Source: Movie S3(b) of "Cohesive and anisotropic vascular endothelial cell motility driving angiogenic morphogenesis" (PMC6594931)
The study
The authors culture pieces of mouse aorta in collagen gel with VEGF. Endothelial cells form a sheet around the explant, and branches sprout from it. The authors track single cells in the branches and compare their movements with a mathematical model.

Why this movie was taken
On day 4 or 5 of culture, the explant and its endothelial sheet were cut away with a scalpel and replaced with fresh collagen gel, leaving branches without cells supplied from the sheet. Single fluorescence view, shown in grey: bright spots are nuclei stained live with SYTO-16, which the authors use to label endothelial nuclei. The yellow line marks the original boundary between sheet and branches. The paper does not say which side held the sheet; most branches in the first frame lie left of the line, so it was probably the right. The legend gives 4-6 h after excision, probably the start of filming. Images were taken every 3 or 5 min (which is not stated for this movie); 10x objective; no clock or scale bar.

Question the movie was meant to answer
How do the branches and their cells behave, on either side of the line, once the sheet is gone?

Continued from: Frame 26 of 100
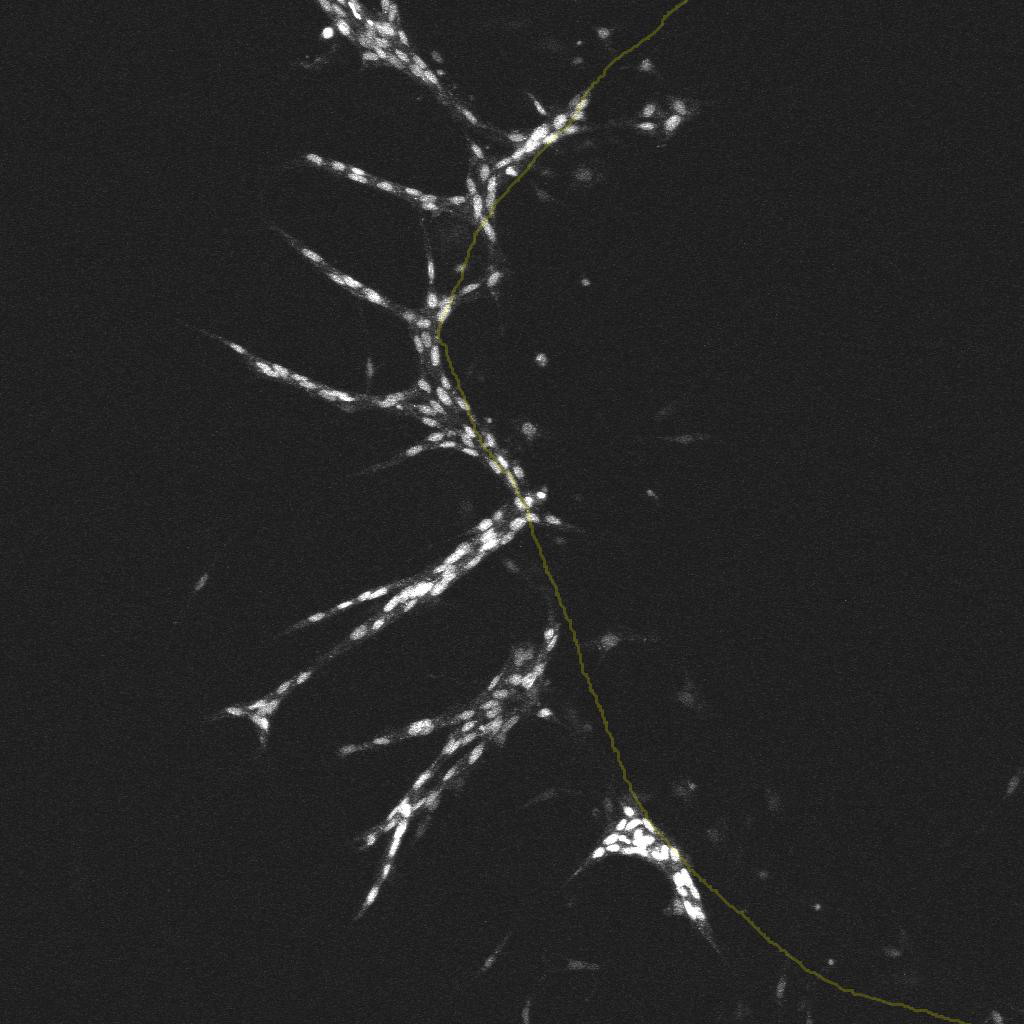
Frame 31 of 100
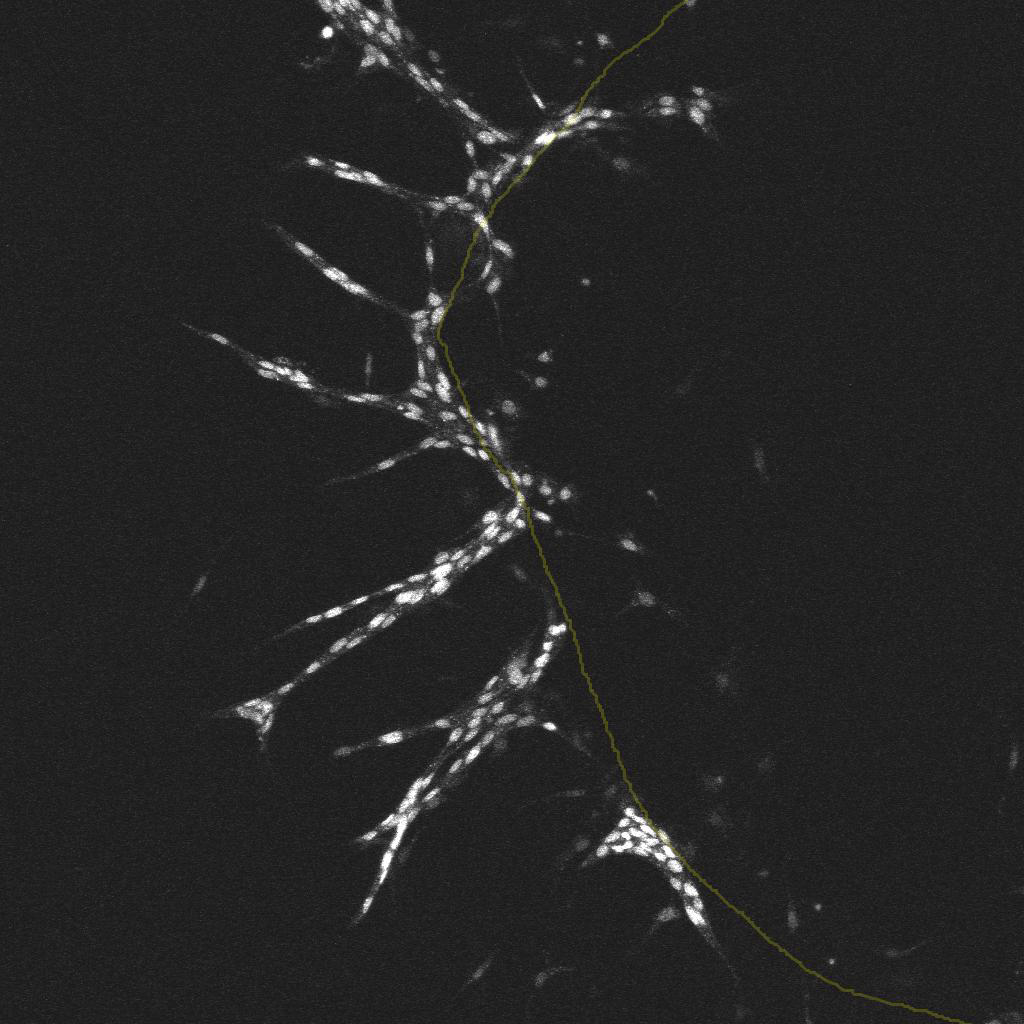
The cut edge has become a second front, drawing cells into the presumed fresh gel. The upper sprout's leaders move further out, and elongated nuclei now enter the thread behind them as cells file down the trunk toward the shortcut, so supply is partly catching up. At the lower end of the cut-edge link, the protruding cell moves quickly away, then slows, trailing at most a faint strand. The doubled spot beside it resolves into separate rounded nuclei, favouring division over fragmentation. An isolated cell nearby also brightens and compacts before two nuclei appear there, probably another division.

Further down, a boundary end refills, a basal cell sends out a long process, and the lowest spike re-extends. At the bridge elbow, the last lower-limb nucleus reverses: it climbs back up to the elbow cell and begins to pass it, meeting a nucleus arriving from above. The lower limb is left empty, so cells use the same track in both directions.

On the branch side, the small sprout and third branch still lengthen, but nucleus-poor gaps open in the upper shafts, probably because cells move on without replacement.

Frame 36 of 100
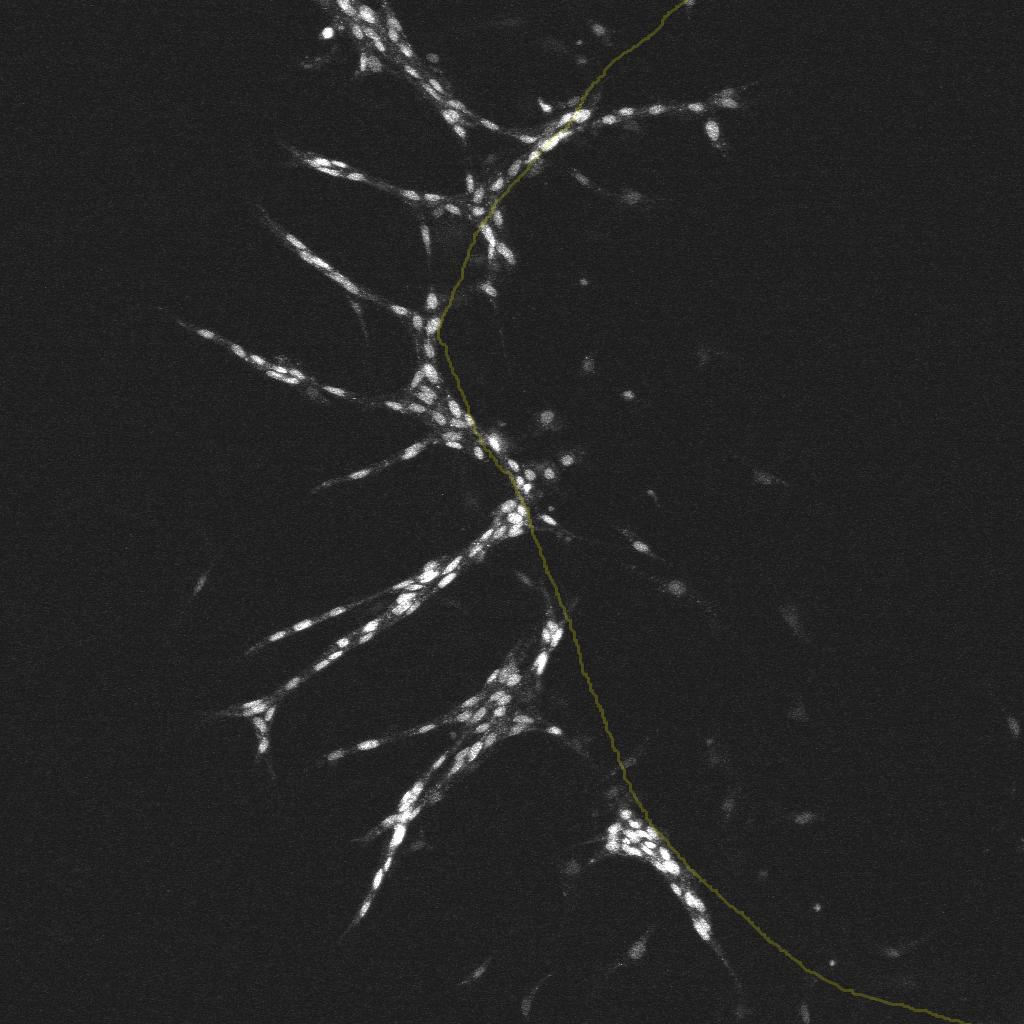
The new sprout in the presumed fresh gel is now being supplied: nuclei string out in single file along its once-empty thread, while its leading group splits, one cell continuing outward and another diverging with its own process. Behind it, the trunk's direct strand to the boundary cluster persists while its older route to the first side branch thins, so the shortcut is probably the main feed.

Cells are also dispersing individually. The presumed daughter cells near the cut edge move apart and further out, which suits division better than death, and another cell trails a strand from the upper cluster.

On the branch side, bunched nuclei spread into files. The small sprout and the upper paired arm advance clearly, the latter reversing its retreat, and a nucleus enters one prong of the forked tip. Gaps in the upper shafts partly refill, so I was too quick to infer a lack of replacement. An isolated elongated cell also migrates up to the second branch and appears to touch it, perhaps joining it, while the cut-edge link beside that branch's base thins again.

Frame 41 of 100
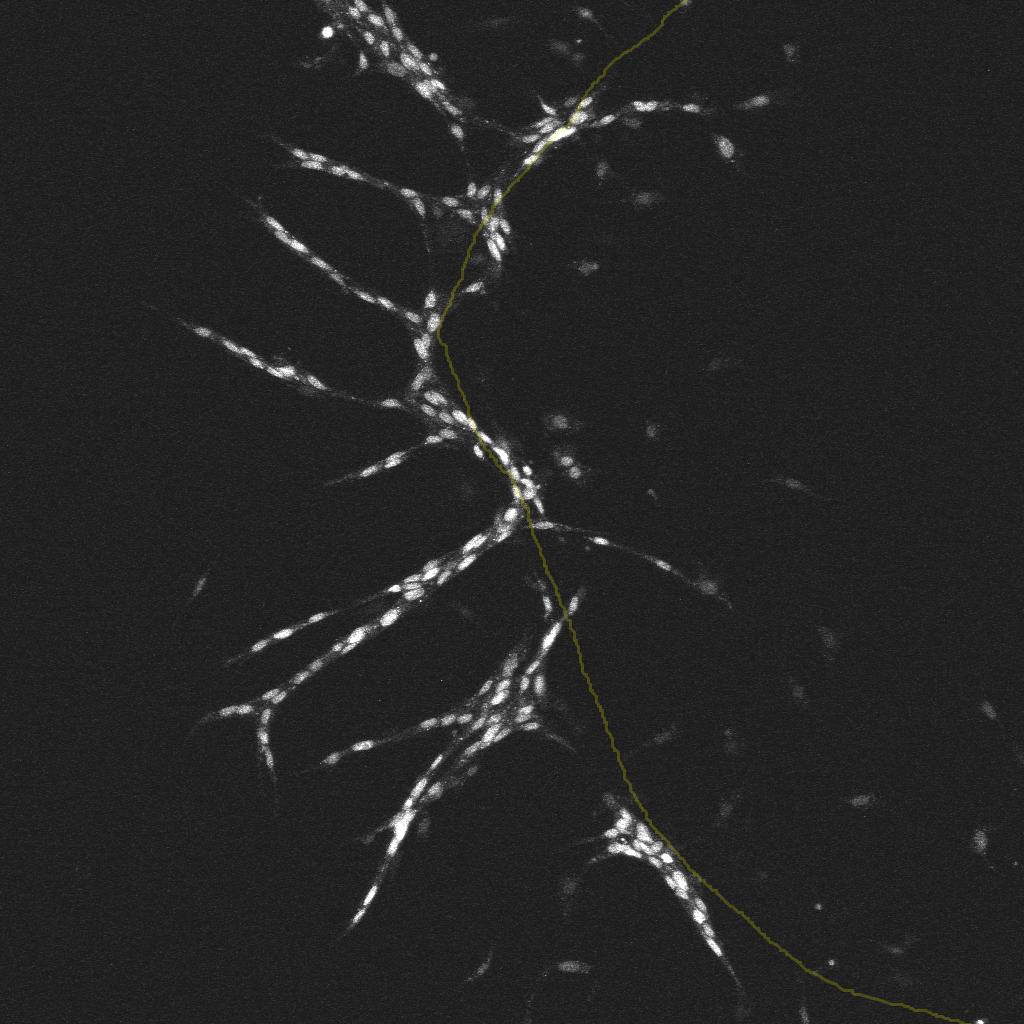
A second sprout now grows from the cut edge into the presumed fresh gel. The cell that left the cut edge earlier is no longer alone: a nucleus that had waited beside the edge has filed out behind it, another enters from the paired branches' base, and one continuous process joins them to a dimmer outermost cell. Thin contacts probably never broke or were soon re-established, so cut-edge outgrowth here is more collective than I suggested.

Feeding is less secure at the upper sprout. Its leader draws away from the file while the trunk strand and the route from the first side branch both lose nuclei, weakening my view that the shortcut would be its main feed. The cut-edge link, by contrast, has refilled.

Division supplies cells locally: a transient pair of bright parallel bars in the lower paired arm looks like separating chromosomes. Farther out, cells now populate both prongs of the forked tip, and both lengthen, turning it into a true branch point. The upper two side branches' leading nuclei also advance. The climbing cell reaches the first branch, and an elbow cell turns into the bridge's lower limb.

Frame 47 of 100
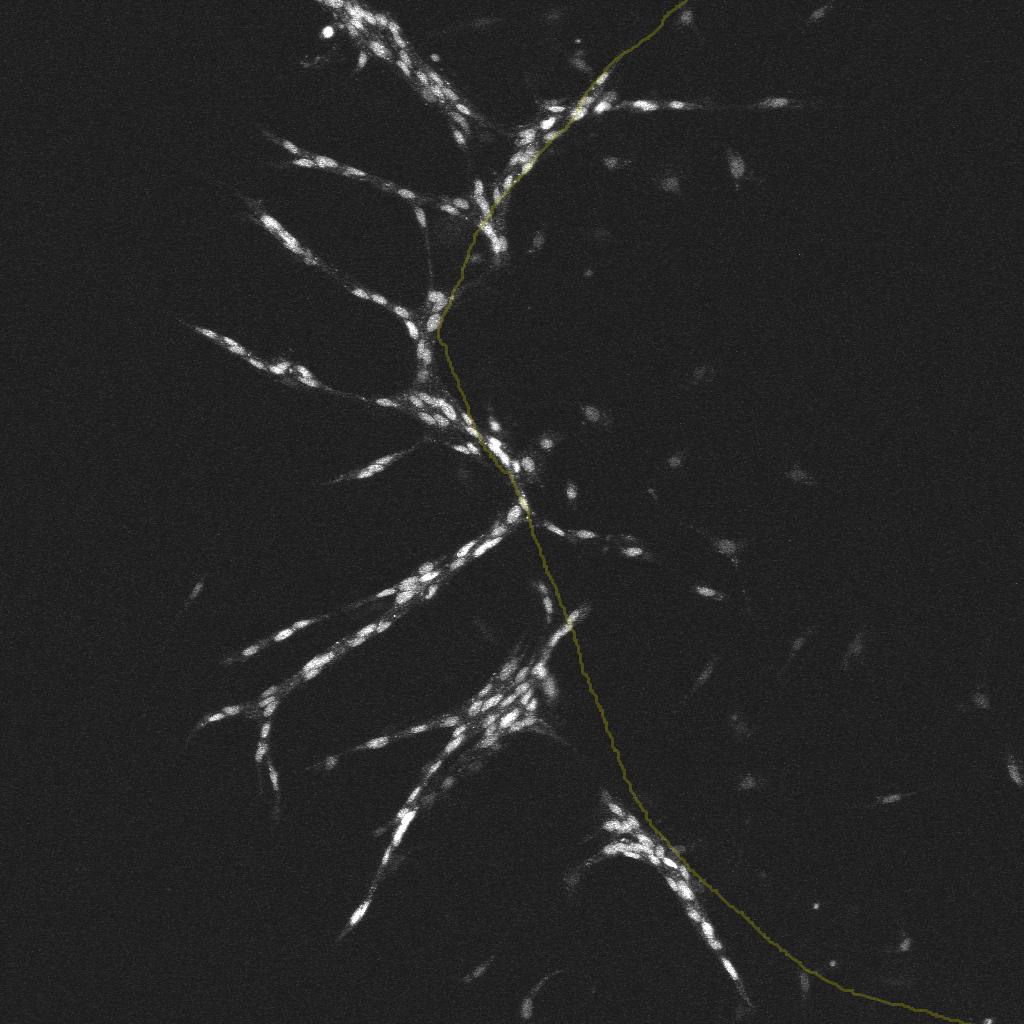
The sprout assembled beyond the paired branches' base is changing leaders and breaking up at its tip. Its second cell runs outward past the dimmer outermost nucleus, then travels on alone with no visible link, while three nuclei close up behind on a shortened strand. So last interval's collective sprout was only transient. Overtaking fits the position exchange known in angiogenesis, though the dimmer cell may lie at another depth. The adjacent cut-edge link thins again as cells leave its lower end.

The upper sprout does better: its leader advances further, now joined to the file by a faint, straight strand, so contact held or was restored. A new process also rises from its boundary cluster. At the bridge, the turning cell completes its crossing and leaves the lower limb empty.

Branch-side tips remain uneven. The uppermost side branch, lowest long branch and lower fork prong lengthen, while the third branch loses its process. The short sprout's cells pull away from its base, leaving a thread. At the lowest cluster, cells enter a curved process, starting a side sprout as the spike advances.

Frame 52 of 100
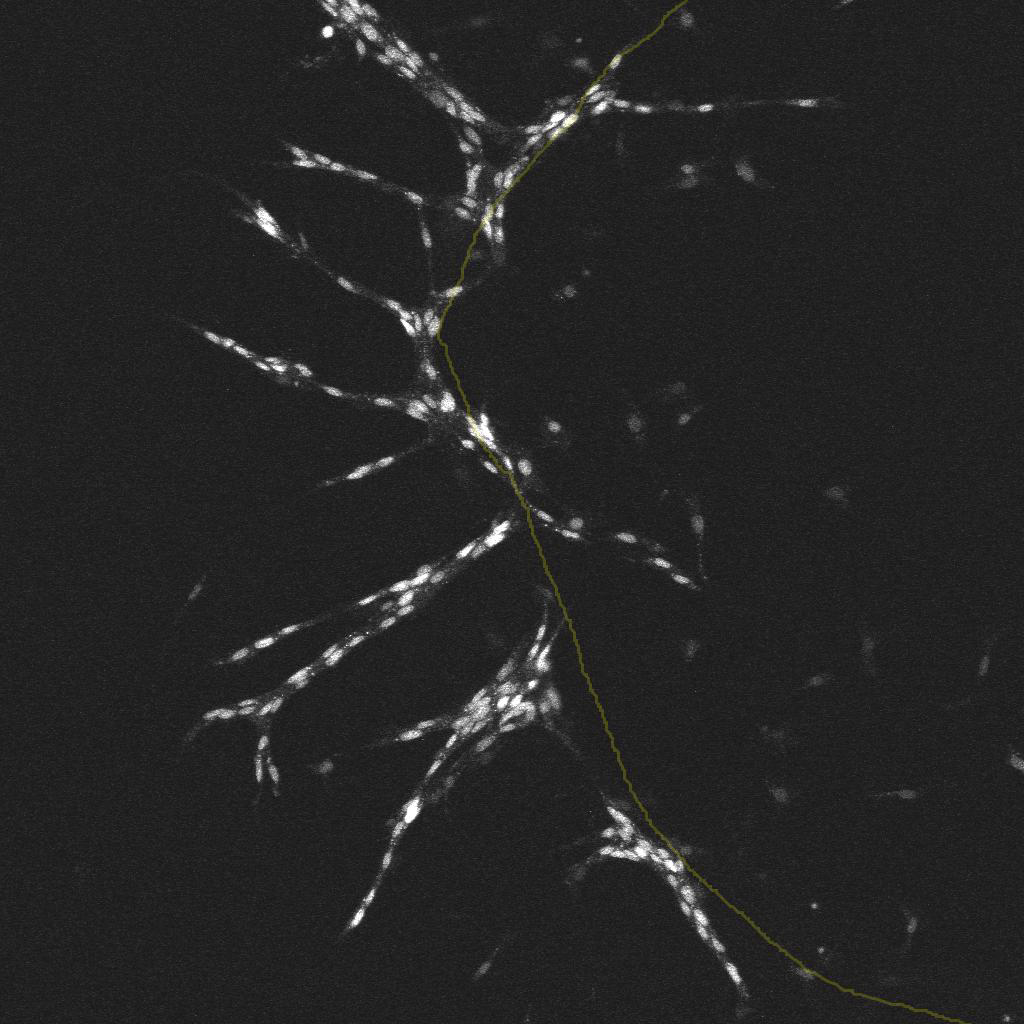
The cut edge is re-sorting its connections rather than simply growing. The runaway leader of the lower presumed fresh-gel sprout stops and backs up slightly while followers advance, so they again line up in single file; its escape was temporary, perhaps because it slowed without neighbours. The paired branches' base, which had been feeding this sprout, withdraws and opens a gap from the cut-edge link, so the sprout now hangs from the link alone. Above, the upper cluster's rising process lengthens along the cut line and carries nuclei, a further outgrowth from the same cluster.

The cluster below pulls its boundary end back, but its opposite process lengthens until a thin strand appears to touch the lowest cluster, a possible new bridge. Its short outer branch also retreats, leaving one dim cell behind.

Nuclei refill both the trunk's shortcut and its older route, so neither is the settled feed. The upper leader still advances ahead of a sparse file. At the bridge, a nucleus from the neighbouring branch starts up the empty lower limb, reversing the earlier traffic.

Other tips exchange gains and losses: the uppermost branch and lower fork prong shorten, while the second branch extends a process.

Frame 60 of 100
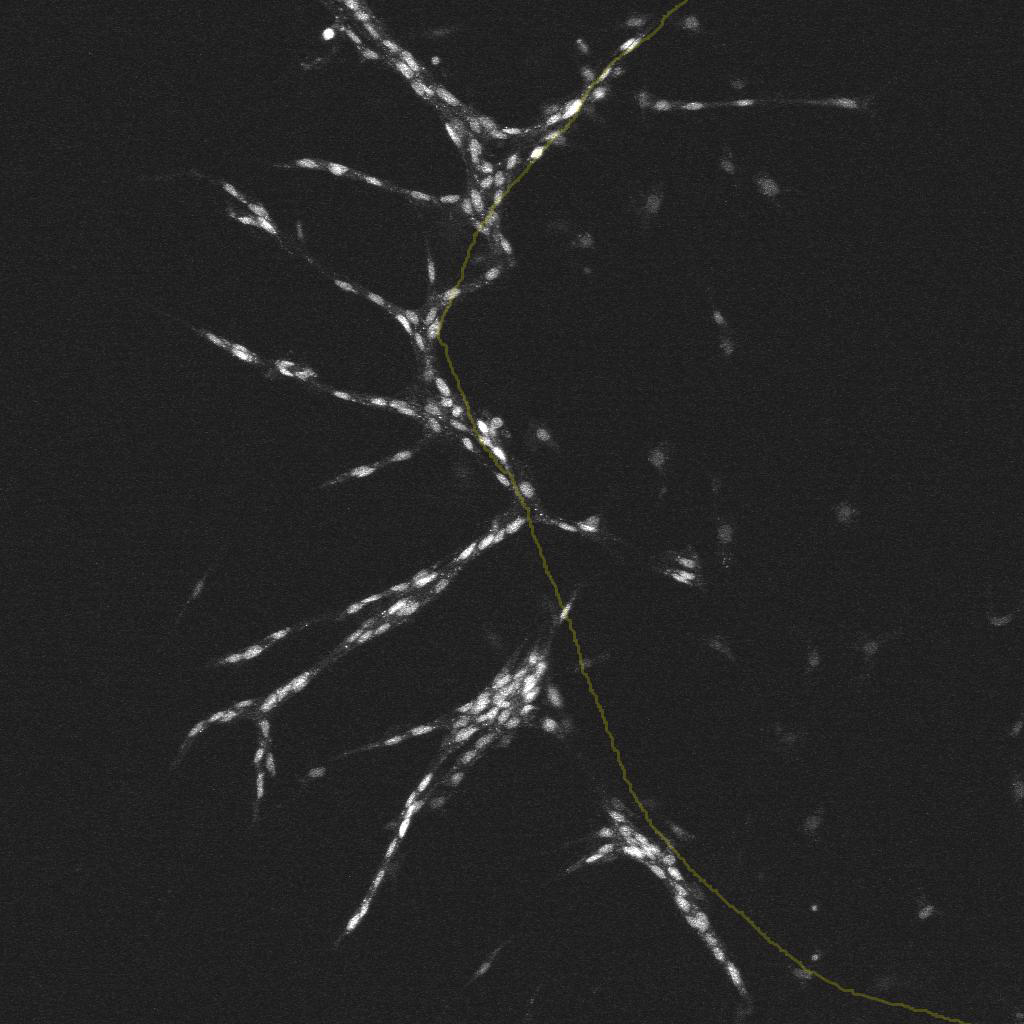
The presumed fresh-gel sprouts are outrunning their cohesion. The upper one breaks from the boundary cluster and becomes a free chain: its leader still advances and its cells stay linked, so collective migration continues without a feeding base. Behind it, cells gather at the shortcut or enter the cluster's rising process instead, which may have starved the junction that failed. The lower sprout parts in its middle; proximal cells draw back to the cut-edge link while distal ones bunch up, joined at most by a faint strand.

On the branch side, contacts reform. The paired branches' base advances again and meets the link, so its withdrawal was temporary. Cells from above round the bridge elbow and refill its lower limb, whereas the thin connection between the first two branches comes apart, leaving its climbing cell attached only below.

The second branch's leaders spread and extend a long process ahead of a sparse shaft. The fork prongs lengthen, and the middle cluster's boundary end pushes a cell across the line, so cut-edge invasion still restarts.

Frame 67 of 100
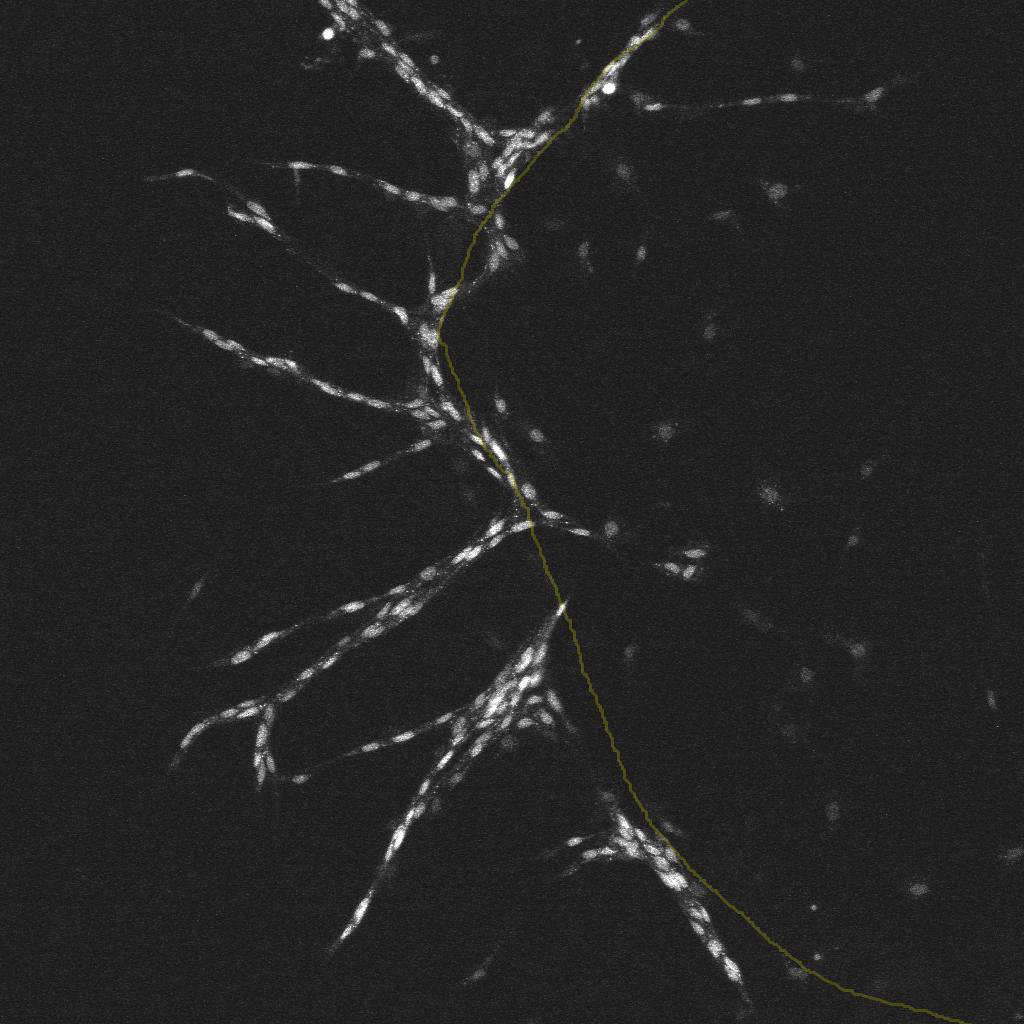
The upper boundary cluster is now building a second outgrowth. Cells file from it into the process that rises along the cut line, which lengthens and fills, while others withdraw to the junction and leave the cluster between them thin. The sprout it fed earlier stays a free chain and stretches as its leader advances while its rear stays put, so traction there comes mostly from the front. One cell in the thinning cluster becomes very bright and round, either entering division or dying.

Elsewhere the network grows and reconnects with cells it already has. The second branch's leading nucleus moves into the long process sent out earlier, leaving its shaft emptier. A loose elongated cell between the first two branches crosses to the first and attaches sideways. The middle cluster's short branch regains a strand to the dim cell it left behind, which now nears the lower fork prong, and a thin process already projects outward where they are about to meet.

Bridge cells pile up at the elbow while the lower limb empties again into the neighbouring branch. The middle cluster's boundary end has pulled back slightly, so its invasion across the line was not sustained. The lowest long branch advances, opening a nucleus-poor gap behind its leaders.

